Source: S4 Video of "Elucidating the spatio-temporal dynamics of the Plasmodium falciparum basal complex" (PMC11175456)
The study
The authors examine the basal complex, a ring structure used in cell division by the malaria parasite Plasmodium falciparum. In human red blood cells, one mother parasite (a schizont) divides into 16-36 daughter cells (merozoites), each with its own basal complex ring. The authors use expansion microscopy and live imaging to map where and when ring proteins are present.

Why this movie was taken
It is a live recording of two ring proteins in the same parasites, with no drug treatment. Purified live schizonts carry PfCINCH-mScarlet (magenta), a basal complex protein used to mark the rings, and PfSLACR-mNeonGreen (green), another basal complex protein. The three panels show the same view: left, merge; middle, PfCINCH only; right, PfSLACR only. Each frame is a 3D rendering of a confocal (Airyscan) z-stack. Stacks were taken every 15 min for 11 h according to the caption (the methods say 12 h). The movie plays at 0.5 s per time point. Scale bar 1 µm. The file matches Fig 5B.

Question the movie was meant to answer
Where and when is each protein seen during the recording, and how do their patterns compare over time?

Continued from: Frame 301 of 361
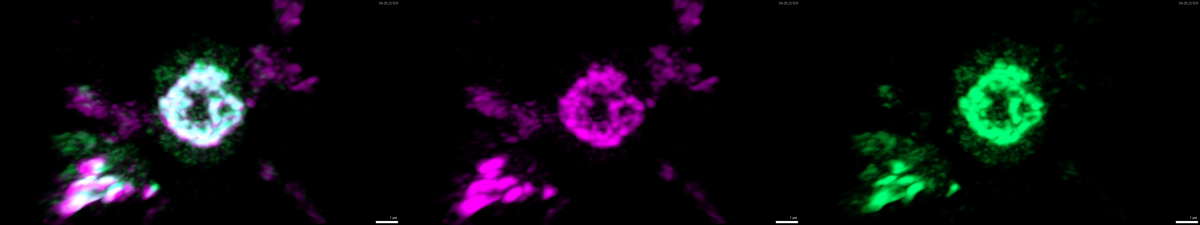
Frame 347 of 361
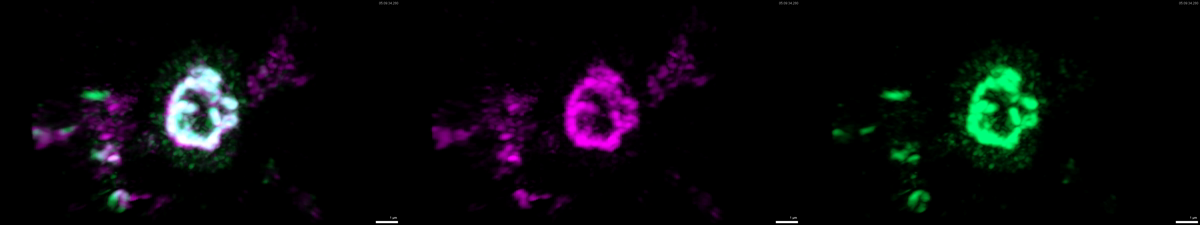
The bright neighbour has most likely come apart into separate daughters, each carrying its own basal complex remnant. Over six time steps (about 43 min on the frame clock), its pieces scatter in the first two and then stay dispersed and rearrange at every step, with no arc reforming. This continued dispersal is what I said would favour separation over a turn. Most pieces are compact, about 0.5–1 µm, usually without a clear lumen, as expected for contracted rings on freed merozoites. Egress is therefore probable, but with host membrane unlabelled, a schizont breaking up is also possible.

In the first step the neighbour's PfSLACR halo disappears as a coherent zone, and PfSLACR falls more than PfCINCH. That ties the halo to the intact group of daughters rather than to stray light. Some pieces still carry PfSLACR alongside PfCINCH, so part of it outlasts separation, but many show mainly PfCINCH. Bodies moving between exposures explain side-by-side offsets and make unequal loss hard to judge in single pieces. Fewer pieces remain, probably because some left the imaged volume.

The central schizont stays intact, double-marked and around a ring-free centre, with flank loops changing. Its array shrinks by roughly 15% in footprint and its PfSLACR halo strengthens, while ring PfSLACR declines somewhat more than PfCINCH; some PfSLACR may leave the rings, though bleaching could contribute. The PfCINCH-rich cluster beside the scattered pieces stays mostly PfSLACR-poor; nearby PfSLACR patches may belong to the dispersed bodies.

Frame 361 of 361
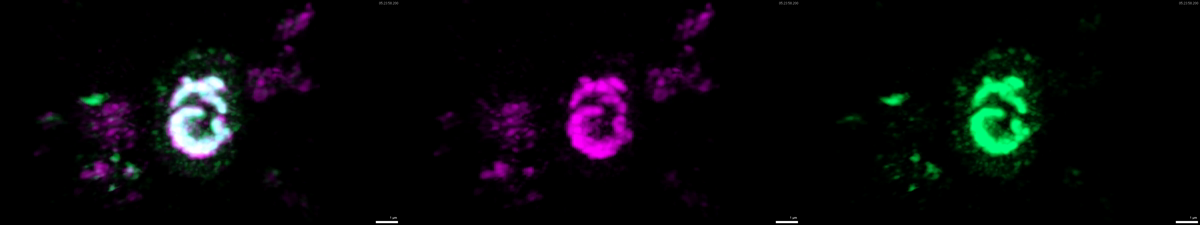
The central schizont ends the recording intact, with PfCINCH and PfSLACR still together on its basal complexes. Over two time steps (about 14 min on the frame clock), a small flank ring, roughly 0.7–0.9 µm across, is visible after the first step but not the second. The array then resolves into an arch above a thick C-shaped band, with few individual lumens. Its footprint is the smallest of the recording, continuing a gradual decline, so rings converging on the centre are likely; narrowing of single rings is possible but cannot be separated from crowded, edge-on views. The PfSLACR halo is at its clearest, reaching about 3 µm from the centre, and egress is not seen.

The bright neighbour's pieces keep moving and dwindle to a few small bodies, supporting separation, with loss from the imaged volume likely. PfCINCH-rich parasites remain largely without PfSLACR.

Overall, PfCINCH marks rings before PfSLACR fills them in the central schizont, and the two then stay together. The timing remains uncertain: the clock already reads 0:58 in the first frame and 5:24 in the last, so about 4.4 h is shown in 37 steps of 7.2 min, whereas the caption's 15-min interval would make it about 9 h.

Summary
Each *P. falciparum* daughter is built behind a basal complex, a ring that, from other work, widens to about 1 µm as it moves basally and then contracts to help free the merozoite [PMC10317984]. At the start, the central schizont carries many open PfCINCH loops but only scattered PfSLACR puncta. PfSLACR then loads steadily onto these rings, rising about nine-fold while PfCINCH stays nearly level: patches and arcs by about 0.7 h after the first frame, near-complete loops by 1.1–1.3 h, and a plateau by about 1.9 h. Both proteins then stay together. As loading ends, the ring array rounds up and draws inward, its footprint falling from about 20 µm² at 1.7 h to about 12 µm² at the end, and a granular PfSLACR halo appears outside it. This steady trend across many views makes convergence of the rings likely, although narrowing of single rings is not resolved. The strongly double-marked neighbour, which has the halo earlier, comes apart from about 3.5 h, probably through egress. Other parasites stay PfCINCH-rich and PfSLACR-poor. These times use the frame clock, which reads 0:58 at the first frame and 5:24 at the last (4.4 h shown, 7.2 min per step). The caption's 15-min interval would make every time about twice as long.

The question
The movie answers the question well for order and place. Both proteins mark the same basal complexes, best seen as loops around shared lumens in frames 92, 108 and 165. In the central schizont, PfCINCH rings exist before substantial PfSLACR (frame 1), PfSLACR becomes patchy (frame 52), then ring-like (frame 108), levels off near frame 165, and both remain at the end (frame 361). Rings are open, roughly 0.7–0.9 µm between the bright parts of their rims, during loading. That fits recruitment near full expansion, as reported for two other late components, PfMyoJ and PF3D7_0214700 [PMC10317984]. PfSLACR-poor parasites fit later recruitment, but their stages are unknown. PfCINCH's first appearance precedes the movie, and the clock conflict prevents firm timing. Side-by-side offsets of about 0.2 µm probably reflect motion or registration and do not establish separate layers.

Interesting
PfSLACR forms a halo outside the rings of the two PfSLACR-rich schizonts, with little PfCINCH. In the central schizont it appears only after loading ends and strengthens while the rings do not, which argues against out-of-focus light. In the neighbour it vanishes when the daughters scatter. It could be PfSLACR in merozoite bodies left outside rings that moved inward. Confidence is moderate that the pool is real and low for where it sits; membrane and apical markers, with untagged controls, would test it.

The neighbour shows a compact array, bright PfSLACR and a halo before the central schizont does, and then comes apart. The two therefore look like successive stages of one sequence, with the neighbour ahead. Confidence is moderate; following the central schizont to its own egress would test it. Several other parasites keep abundant PfCINCH but little PfSLACR for hours, and may be younger, arrested or unhealthy; tightly synchronised parasites with stage and viability markers would separate these.

PfSLACR falls more than PfCINCH when the neighbour scatters, and late in the central schizont. The same line in the paper's S2 Video also loses PfSLACR faster around dispersal, leaving PfCINCH spots spread around a central PfSLACR mass. Merozoites may carry away PfCINCH more completely than PfSLACR. Confidence is low to moderate, given bleaching, loss from view and motion between exposures; simultaneous two-channel imaging and staining of freed merozoites would test it.

